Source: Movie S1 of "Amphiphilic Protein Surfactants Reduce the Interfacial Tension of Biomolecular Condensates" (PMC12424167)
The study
The authors work in vitro, without cells. Purified RGG–RGG, a tandem repeat of the disordered RGG domain of the C. elegans P granule protein LAF-1, forms liquid condensates. They add fusion proteins that join one RGG domain to GFP and a folded domain (MBP or GST), which coat the condensate surface, and test how these affect the condensates' physical behaviour.

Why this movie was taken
It belongs to the optical tweezers droplet fusion assay, in which two condensates are held in separate traps and brought together. The text cites it for samples with more than 5 µM amphiphilic protein; which of the two proteins is used here is not stated. Single panel, apparently transmitted-light (brightfield) grayscale, with no fluorescence marker shown; the round objects are condensates. The printed clock runs from 0 to 10 s over 206 frames, consistent with the assay's stated 20 Hz. Scale bar 5 µm.

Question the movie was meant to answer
How do two condensates carrying a high concentration of amphiphilic protein behave when optical tweezers are used to bring them together?

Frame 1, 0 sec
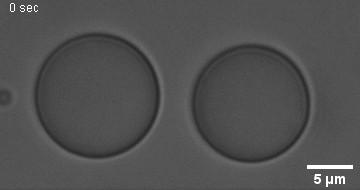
Each round body is a condensate of purified RGG–RGG, a dense protein liquid that has separated from the surrounding dilute solution. The disordered RGG chains are rich in arginine, glycine and aromatic residues, and they hold together through many weak, short-lived contacts, so the chains can rearrange and the droplet flows. The added amphiphile should sit at the boundary: its single RGG domain mixes with the condensate, while GFP and the folded MBP or GST face the water, much as a surfactant coats oil. Brightfield shows only the refractive-index step at the edge, so the coat itself is not visible here.

Bare liquid condensates normally merge on contact, because interfacial tension drives two droplets toward one smaller surface while viscosity slows the flow. The experiment asks whether a dense coat changes this, perhaps by lowering the tension or by blocking RGG–RGG contact sterically.

At the start the two condensates are still apart, about 13.5 and 12.5 µm across, with some 3.5 µm of solution between them. Both are nearly perfect circles with smooth rims and even interiors, which fits tension-rounded liquids with no visible aggregates, though shape alone cannot prove fluidity. Neither yet deforms toward the other.

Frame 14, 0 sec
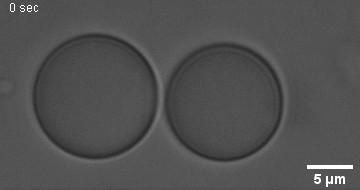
The smaller condensate is carried by its trap toward the larger one, which stays almost in place. Their gap closes from about 3.5 µm to under 1 µm in less than a second, at roughly 4 µm/s and fairly steadily. This is imposed transport, so it says nothing yet about attraction between the coats.

The moving condensate keeps its round outline and diameter. At this speed, the drag of water is probably far too weak to deform the droplet against its interfacial tension, even if the amphiphile has lowered that tension.

A strip of solution still separates the two rims, and neither facing surface flattens or bulges, so I see no contact, neck or protein exchange. The next step should be drainage of the remaining water. Whether RGG chains then bridge the gap, or the projecting folded domains hold the surfaces apart, is still open.

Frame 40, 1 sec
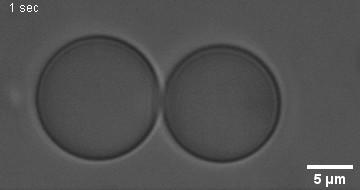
The two condensates have now come into apparent contact but have not begun to merge. The last stretch of the gap closes within the first few tenths of a second, and the rims then stay side by side for most of the interval, with centres about 13.6 µm apart. Neither condensate flattens noticeably. The larger one is not pushed back either; it drifts some 0.1–0.2 µm toward its neighbour, so the two are probably resting against each other under little or no load.

If RGG chains had bridged the interface, interfacial tension should pull open a neck and fill the sharp notches on either side of the contact. Those notches stay sharp and both outlines remain circular. In other work, bare RGG–RGG droplets fused rapidly and rounded up (PMC6065366), so this pause suggests a barrier. The amphiphile's folded domains, projecting from both surfaces, probably keep the RGG-rich interiors apart.

A film of water too thin to resolve in brightfield, draining slowly or simply not squeezed, could also explain the delay. About a second of apparent contact cannot separate a brief lag from stable resistance.

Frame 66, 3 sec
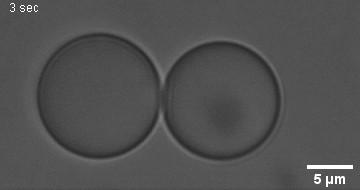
The two condensates still do not merge: they lie side by side for this whole interval, more than a second, with no neck forming. Their centres come about 0.15 µm closer, partly because the smaller one inches toward its neighbour and partly because the larger one creeps the same distance or less toward it. Neither recoils, so nothing here shows that the traps are pressing them together. Both keep their diameters and round outlines, and the notches beside the contact stay sharp. Longer contact makes a brief drainage lag less likely and favours a lasting barrier, probably the folded domains crowding both surfaces and keeping the RGG chains from bridging. An unsqueezed or slowly thinning water film is still possible.

A diffuse dark patch crosses the smaller condensate from its far side toward its middle, slowing as it nears the centre. This is probably a third, out-of-focus condensate above or below, drawn toward the same trap; another blurred shadow now appears in the solution nearby. An inclusion moving inside the condensate cannot be excluded, but the patch does not enter through the contact, so it gives no evidence of protein exchange.

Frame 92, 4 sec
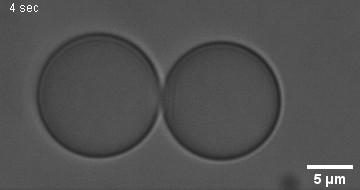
The two condensates still resist merging: after roughly three seconds of contact they remain separate, with no neck, unchanged diameters and unfilled notches beside the contact. High internal viscosity alone would slow rounding after merger, but a neck should have begun to widen once RGG chains bridged the surfaces. The block therefore probably lies at the interface, where crowded folded domains keep the RGG interiors apart. The rims grow harder to tell apart at the contact, but the centre-to-centre distance hardly changes, so this is more likely a small shift in focus or tilt than film rupture.

The dark patch over the smaller condensate fades almost in place within about half a second. A third condensate moving along the optical axis, farther out of focus, fits best. Absorption cannot be excluded, since a body a few micrometres wide would barely enlarge its host. Another blurred body in the solution nearby darkens and sharpens, probably also drifting through depth.

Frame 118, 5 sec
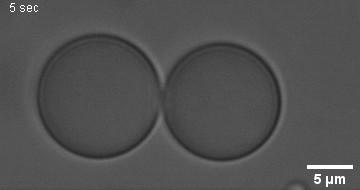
The two condensates stay side by side without merging, now for nearly five seconds. Their diameters and centre-to-centre distance are essentially unchanged, and the notches beside the contact remain open. For comparison, the viscosity (10 Pa s) and interfacial tension (210 µN/m) listed for LAF-1 RGG condensates (PMC12289542) would let a bare, purely viscous pair of this size round up in roughly 0.6 s once joined. The delay is therefore probably a barrier to joining.

The contact also does not spread into a flat facet. If the surfaces truly touch, strongly sticky coats should pull them together into a widening patch, so adhesion between the projecting folded domains is probably weak compared with the tension that keeps each droplet round. This fits a crowded, mainly repulsive coat. Since neither condensate is visibly pushed or flattened, though, a film of water up to a few tenths of a micrometre thick could still separate them.

The small body in the nearby solution changes from a dark blur to a ring and then to a bright-centred spot. That sequence fits a small condensate drifting through focus, which makes the same explanation more plausible for the earlier shadow over the smaller condensate, without ruling out absorption there.

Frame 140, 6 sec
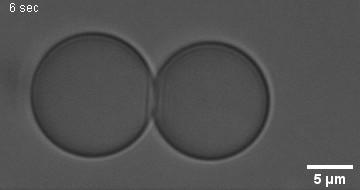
The two condensates now meet their first clear push and still do not merge. For most of this interval the pair stays as before. Then, in the last third of a second, the smaller condensate moves about 1.2 µm toward the larger one. Their centres close slightly before the larger one starts to give way, and it then shifts about 0.6 µm the same way, so they end up some 0.6 µm closer. Motion passed from one to the other in this order shows real mechanical contact, with the trap of the smaller condensate probably driving it; drift of the whole sample would move both together.

The contact widens to some 4 µm. Two facing rims cross it, with a thin line as light as solution between them, and the notches at its ends remain. The rims lie back from where the full circles would reach and do not cross, and both condensates stay equally in focus. This favours two soft droplets flattening against an intact film over one riding up on the other. A merging neck would replace those lines with continuous protein liquid. Flattening under load should squeeze water out and crowd the folded domains together, a stricter test of the barrier than the earlier resting contact.

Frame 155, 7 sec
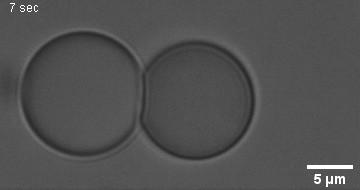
The barrier survives its hardest compression yet. The smaller condensate first moves quickly toward its neighbour, then creeps on, about 1.7 µm in all. The larger one gives way by roughly 1 µm, so the centres close by some 0.6 µm, to about 12.3 µm against 13.5 µm when they rested side by side.

The contact widens to about 5 µm, with fairly straight facing rims meeting at clear corners. For the first half second both condensates stay in sharp focus, and a thin line as light as solution separates the two rims; neither rim reaches as far as its own full circle would. Flattening against a remaining film explains this better than overlap in depth, which would show crossing arcs and blur. Later in the interval that line fades and a faint second rim appears on the larger condensate, so tilt or displacement in depth is probably starting.

Such flattening suggests low interfacial tension. At the 210 µN/m listed for LAF-1 RGG (PMC12289542), holding so wide a facet would take about a nanonewton, probably more than a trap exerts on a weakly refracting droplet. This movie cannot show that the amphiphile lowered the tension, but surfactant-like proteins are known to do so (PMC12289542). No neck has opened; the compressed folded domains, or a slowly draining film, probably still keep the RGG chains from bridging.

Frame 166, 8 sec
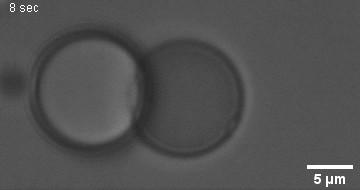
The two condensates now slip past each other in depth instead of merging. Over about half a second their centres close by a further 2 µm or so, to roughly 10 µm, well short of the 13.5 µm at which they rested side by side. The larger condensate's rim becomes thick and dark and its interior brightens, while the smaller one blurs much less, so the larger is probably being squeezed out of the focal plane. It also moves back toward its neighbour, perhaps because its trap can pull it sideways again once it rides over or under the other.

The light line that separated the flattened rims gives way to a dark band, and a curved trace now lies inside the larger rim at the contact, as expected once the outlines overlap. The flattened contact has therefore probably been released by tilting out of the plane, not by opening a neck.

Each condensate keeps its own rounded outline, with no neck visible, although defocus now hides the true contact. Such easy sliding fits a lubricated, weakly adhesive interface, probably a crowded amphiphile coat with water between. A tiny speck rides at the smaller condensate's rim, on the side away from the contact.

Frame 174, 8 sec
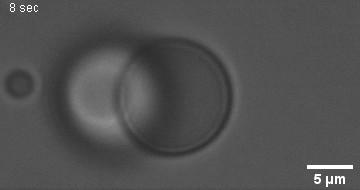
The condensates roll or slide almost over one another while staying separate bodies. Their centres close from about 10 to roughly 7 µm within half a second. Coated spheres still touching at these lateral separations would have to be offset in depth by about 9 and then 11.5 µm, which fits the larger one's increasing blur.

The smaller condensate stays near focus, and its complete rim can now be followed across the overlap at an unchanged 12.5 µm diameter. A liquid neck would have distorted or erased that rim, so stacking explains the overlap without fusion, although the true contact now lies along the optical axis and is hidden. The larger one's shrinking bright centre is probably a defocus effect rather than protein loss.

The smaller condensate's return to a full circle means that its flattened side has relaxed as the load eased, as a liquid rounded by interfacial tension should do. Escape past a neighbour, rather than sticking, favours a weakly adhesive amphiphile coat.

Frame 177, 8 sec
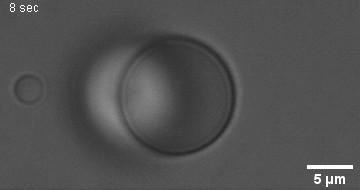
The larger condensate keeps sliding over or under its neighbour, now faster, and the two still do not merge. Their centres close laterally from about 7 to 5.3 µm in roughly 0.15 s, almost entirely because the larger one moves. At near 11 µm/s, water drag on it would be only a piconewton or two, within reach of a trap. The trap holding the smaller condensate is probably now drawing the larger one in as well, and little adhesion seems to hold it back.

The smaller condensate's rim sharpens and stays complete and circular across the overlap, so no sign of a neck distorts its outline, although the contact itself is hidden in depth. This fits a lubricated coat of folded domains, but cannot exclude a trapped water film.

A third condensate, about 3 µm across, follows by roughly 1 µm and comes into focus. The larger one's wake probably carries it, though optical pull or sample flow is possible.

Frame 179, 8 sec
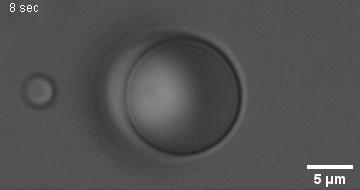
The larger condensate accelerates toward a stacked position over or under its neighbour, still with no sign of merging. It travels about 2.4 µm in roughly 0.1 s, while the smaller one moves about 0.6 µm the same way, so their centres close laterally from about 5.3 to 3.5 µm. If their surfaces touch, they must now be about 12.5 µm apart in depth. The speed-up fits a body falling into the trap that holds its neighbour, with few lasting RGG bridges to brake it.

The smaller condensate keeps a complete, circular rim at about 12.5 µm, so it has not visibly taken up its neighbour. Its new movement could come from drag through the thin water layer between the coats, or from the larger one deflecting the trapping light. The third condensate also advances about 1 µm and slips out of focus, so sample flow may contribute, but flow alone cannot explain three different speeds.

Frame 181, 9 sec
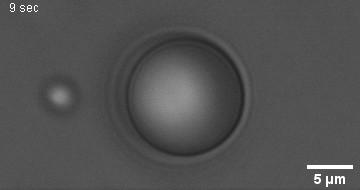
The larger condensate settles almost directly over or under its neighbour, and the pair still shows no sign of merging. Its blurred outline shifts until the two lie nearly concentric, with centres roughly 1–2 µm apart laterally, so touching spheres would now be stacked almost fully along the optical axis, about 13 µm apart. Both are probably being drawn into the same trap, one behind the other.

The smaller condensate moves only about 0.3 µm and keeps a complete rim at 12.5 µm. Full fusion of the two volumes should give a sphere about 16.5 µm across, so the unchanged rim argues against it. A narrow neck along the optical axis would be hidden, though interfacial tension should soon widen it and distort the rim.

The third condensate travels about 2.3 µm toward the pair and defocuses to a bright spot. It outpaces the smaller condensate, so optical pull or the larger one's wake explains this better than uniform sample drift.

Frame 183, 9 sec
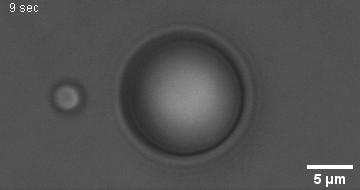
The larger condensate slides across the axis of its neighbour and out the other side, still with no outward sign of merging. Its bright centre moves about 1.5 µm at a nearly steady pace of some 15 µm/s, from about 1 µm on one side of the smaller one's centre to about half a micrometre on the other. A body simply falling into a trap centred on its neighbour should slow near the axis, so the pull probably lies farther on.

The smaller condensate barely moves, and where its rim is not masked it keeps its earlier radius, for a diameter of about 12.7 µm. The larger one's blurred edge extends past it on the trailing side, which makes the joint outline look wider and its rim there thick. Two outlines of different sharpness that shift against each other fit two separate bodies.

The joint outline also stays well below the 16.5 µm expected after full fusion, so the volumes have not rounded into one sphere. Seen end-on, however, a young neck would be hidden.

The third condensate advances another 0.8 µm and regains a defined edge, still probably drawn by the trap or the wake.

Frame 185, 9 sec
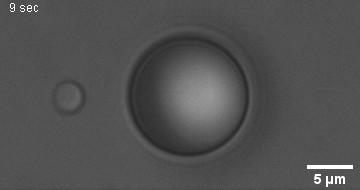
The two condensates keep sliding past each other in depth and remain separate bodies. The out-of-focus larger one's bright centre travels about 1.4 µm in roughly 0.1 s, while the sharp rim moves only about 0.5 µm the same way. The bright centre now lies some 1.5 µm off the rim's centre, with faint shading beyond the rim on that side. A single fused sphere should be symmetric, so this asymmetry argues against merger, although a hidden neck remains possible.

Inertia is negligible at this scale, so moving on past the centre is not coasting; a trap's pull is probably centred farther along, or the condensates are displacing each other. The sharp rim, still about 12.7–12.8 µm across, is the smaller condensate's own outline, so it has not visibly taken up its neighbour. Such quick relative motion still fits a weakly adhesive coat.

The third condensate moves only about 0.2 µm while coming into focus, which weakens uniform sample flow as the driver.

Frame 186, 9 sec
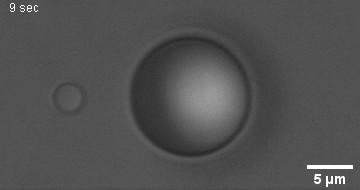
The stacked condensates keep shifting past each other at much the same pace, and still show no outward sign of merging. The sharp rim of the smaller one moves only about 0.2 µm, while its partner's bright centre advances about 0.6 µm, so their offset reaches nearly 2 µm. The shading beyond the rim, probably the blurred edge of the out-of-focus partner, reaches farther out on the same side, and the dark crescent on the opposite side widens. The larger condensate is therefore leading, probably because it responds first to a trap whose centre now lies beyond the pair.

The smaller rim stays circular at about 12.7 µm, well below the 16.5 µm expected for a fused sphere, and the lopsided interior fits two separate bodies refracting light in series. The coat or a trapped water film probably still keeps the RGG interiors apart, though a narrow neck in depth remains hidden.

The third condensate barely moves and its edge fades, so neither trap nor wake now draws it noticeably sideways.

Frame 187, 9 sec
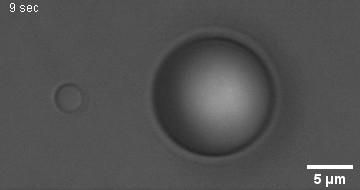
Both stacked condensates are now swept quickly in the direction the larger one had been leading, still as two bodies. In a single 0.05 s step the smaller one's rim jumps about 2.5 µm, roughly 50 µm/s, while its partner's bright centre advances about 1.75 µm, so their offset falls from about 1.9 to 1.1 µm. The third condensate stays put, so sample flow cannot explain this. The move heads back toward the side from which the smaller condensate was first brought, so its trap is probably retracting and pulling both along. At this speed water drag on the smaller condensate would be several piconewtons.

The larger one may also drag its neighbour through the thin water layer between the coats, or a hidden neck could link their motion, so this weakens the case for complete slip. Still, the unequal displacements and remaining asymmetry do not suit one fused sphere. The smaller rim still measures about 12.8 µm, against 16.5 µm expected after full fusion, so it has taken up no visible volume.

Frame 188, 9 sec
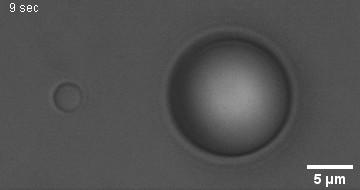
The stacked condensates now travel almost as a unit and line up further, still without rounding into one larger body. The smaller one's rim moves about 1.8 µm and its partner's bright centre about 1.4 µm the same way, so their offset shrinks from about 1.1 to 0.65 µm. The third condensate barely moves, so a trap, rather than sample flow, probably carries the pair.

Shared motion alone does not show fusion: two coated condensates held in one trap would move together, and the thin water layer between them would couple them further. A hidden neck along the optical axis would do the same.

The smaller rim keeps its diameter of about 12.8 µm on the sides where it is clear, against 16.5 µm for full fusion. A blurred edge lies outside it on the trailing and upper sides, and the shading beyond the leading side recedes, as expected if the larger condensate's outline is coming nearly into register behind it. The coat probably still keeps the RGG interiors apart, though this end-on view cannot test the contact itself.

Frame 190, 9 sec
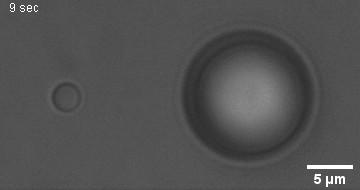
The two condensates are carried on together and start to leave the focal plane, and the pair still has not rounded into one larger body. Over about 0.1 s the outline and the bright centre both move roughly 1.7–1.8 µm, so their offset stays near half a micrometre while both slow down. This is what a trap should do once it holds the two as a stack and comes to a stop. The third condensate shifts only about 0.2 µm, the opposite way, so sample flow is not responsible.

The smaller one's sharp rim, which could be followed until now, dissolves into a broad dark band with a nearly complete inner ring. Two outlines at different depths would look like this, though defocus fringes of a single sphere could look similar. Loss of that rim removes the best evidence I had for two bodies during the slide. The outer edge reaches about 14.5 µm, but it is blurred, so defocus probably explains the growth, and it remains below the 16.5 µm expected for full fusion. The coat probably still holds, but a hidden neck cannot be excluded.

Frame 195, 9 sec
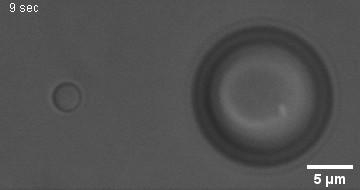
The condensates settle along their shared axis and probably shift in depth together, with no clear sign that they have become one liquid body. The outer rim moves about 0.6 µm almost at once, then creeps roughly 1 µm further, as expected when a trap's sideways pull weakens near the axis. The third condensate stays put, so sample flow is not the cause.

The rim widens gradually from about 14.3 to 15.3 µm while its dark band thickens and the bright centre spreads into a ring around a dimmer middle. Lens-like droplets moving along the optical axis would do this. Fusion would also enlarge the outline, and 15.3 µm now approaches the 16.5 µm expected, so size no longer argues strongly against merger. The ring's slight offset from the rim hints at two bodies.

A small bright spot appears late on the ring and travels with the pair. It could be refracted light, a tiny condensate, or solution trapped between the coats; brightfield cannot say which.

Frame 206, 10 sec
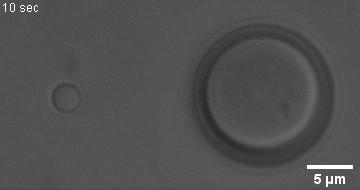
The condensates come to rest as an aligned stack, and by the end of the movie the pair has not clearly become one liquid body. They stop only about 1.5 µm beyond the place where the smaller one started, as expected if its trap had returned there carrying both. The outer outline stops growing at about 15.2 µm, still short of the 16.5 µm expected for full fusion. Meanwhile the inner ring widens from roughly 9 to nearly 12 µm, mostly in the first quarter second, then levels off. That fits the pair slowing as it settles along the optical axis, with the smaller condensate's edge perhaps nearing focus. The ring sits about 0.3 µm off-centre, which mildly favours two bodies, although a defocused single sphere could look similar.

The small spot fades and then returns dark in nearly the same place, as a real particle or pocket passing through focus would, so stray refraction is now less likely. A similar speck sat on the smaller condensate's outer rim at about 8 s, so a particle at its surface is at least as likely as a pocket trapped between the coats.

The clearest evidence for resistance remains the flattened contact under load at about 7 s, when both outlines were in focus with a film between them, and the smaller rim that kept its size during the slide. A crowded amphiphile coat probably explains it, but the final contact is hidden end-on.

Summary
Purified RGG–RGG condenses into liquid droplets through weak, short-lived contacts between disordered chains. The amphiphile should anchor in the surface by its RGG domain and expose GFP and MBP or GST to the water, although brightfield cannot show this coat. In other work, bare RGG–RGG droplets fuse rapidly and round up (PMC6065366).

Here, two condensates about 13.5 and 12.5 µm across start 3.5 µm apart. A trap brings the smaller one into apparent contact at about 1 s. They then rest side by side for roughly five and a half seconds, round, with no neck and open notches beside the contact, but also with no visible load. From about 6.7 s the smaller one is pushed in and the larger one is displaced, the first clear mechanical contact. Their facing sides flatten over some 4–5 µm with a thin line of solution-like contrast between them, while both stay in focus until about 7.5 s. The pair then tilts out of plane, and at about 8 s the larger condensate slides over or under its neighbour, whose circular rim stays complete. It passes right across the smaller one's axis. At 9.3–9.8 s both are swept about 8 µm back toward the smaller one's starting place, probably by its retracting trap, and end nearly concentric. The projecting domains probably keep the RGG interiors apart, though a thin water film could also contribute.

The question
The condensates resist fusion: they lie side by side for seconds, flatten without joining when pushed, and then slip past each other. The movie answers the question clearly for the side-by-side contact, but only partly for the end state. The strongest evidence is the loaded contact at about 7 s, where two flattened rims face each other across an intact boundary. Next is the slide at 8–9.4 s, where the smaller rim stays circular at about 12.5–12.8 µm while its neighbour crosses it. The earlier rest at 1–6.5 s is weaker evidence, because nothing shows that the two were pressed together. At 10 s the outline is about 15.2 µm, below the 16.5 µm expected for full fusion, but defocus and the end-on view could hide a neck. With no uncoated control or visible coat here, the movie cannot by itself show that the amphiphile causes the resistance.

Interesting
First, the condensates slide past each other quickly at 8–9 s, at roughly 10–20 µm/s, without visible sticking. The coat may be repulsive and lubricating as well as a fusion barrier. I am moderately confident; trap force recordings during contact, sliding and retraction, across amphiphile doses and salt concentrations, would test this.

Second, the contact forms a facet only under load, at about 7 s, and not during the earlier rest. This suggests weak adhesion and a soft surface. At the 210 µN/m listed for LAF-1 RGG condensates (PMC12289542), such a facet would need about a nanonewton, so the coated interface may have a much lower tension. I am moderately confident about the flattening and less so about the tension, because the trap force is not shown. Side-view or confocal imaging, with tension measured by micropipette aspiration with and without amphiphile, would test it.

Third, a small spot travels with the stacked pair at 9–10 s, fading and returning dark in nearly the same place. A similar speck sits on the smaller condensate's outer rim at about 8 s, so it could be a particle or tiny condensate at a surface, or solution trapped between the coats. My confidence in any one identity is low. Two-colour confocal imaging of differently labelled condensates, with a dye in the solution, would identify it and reveal any hidden neck.

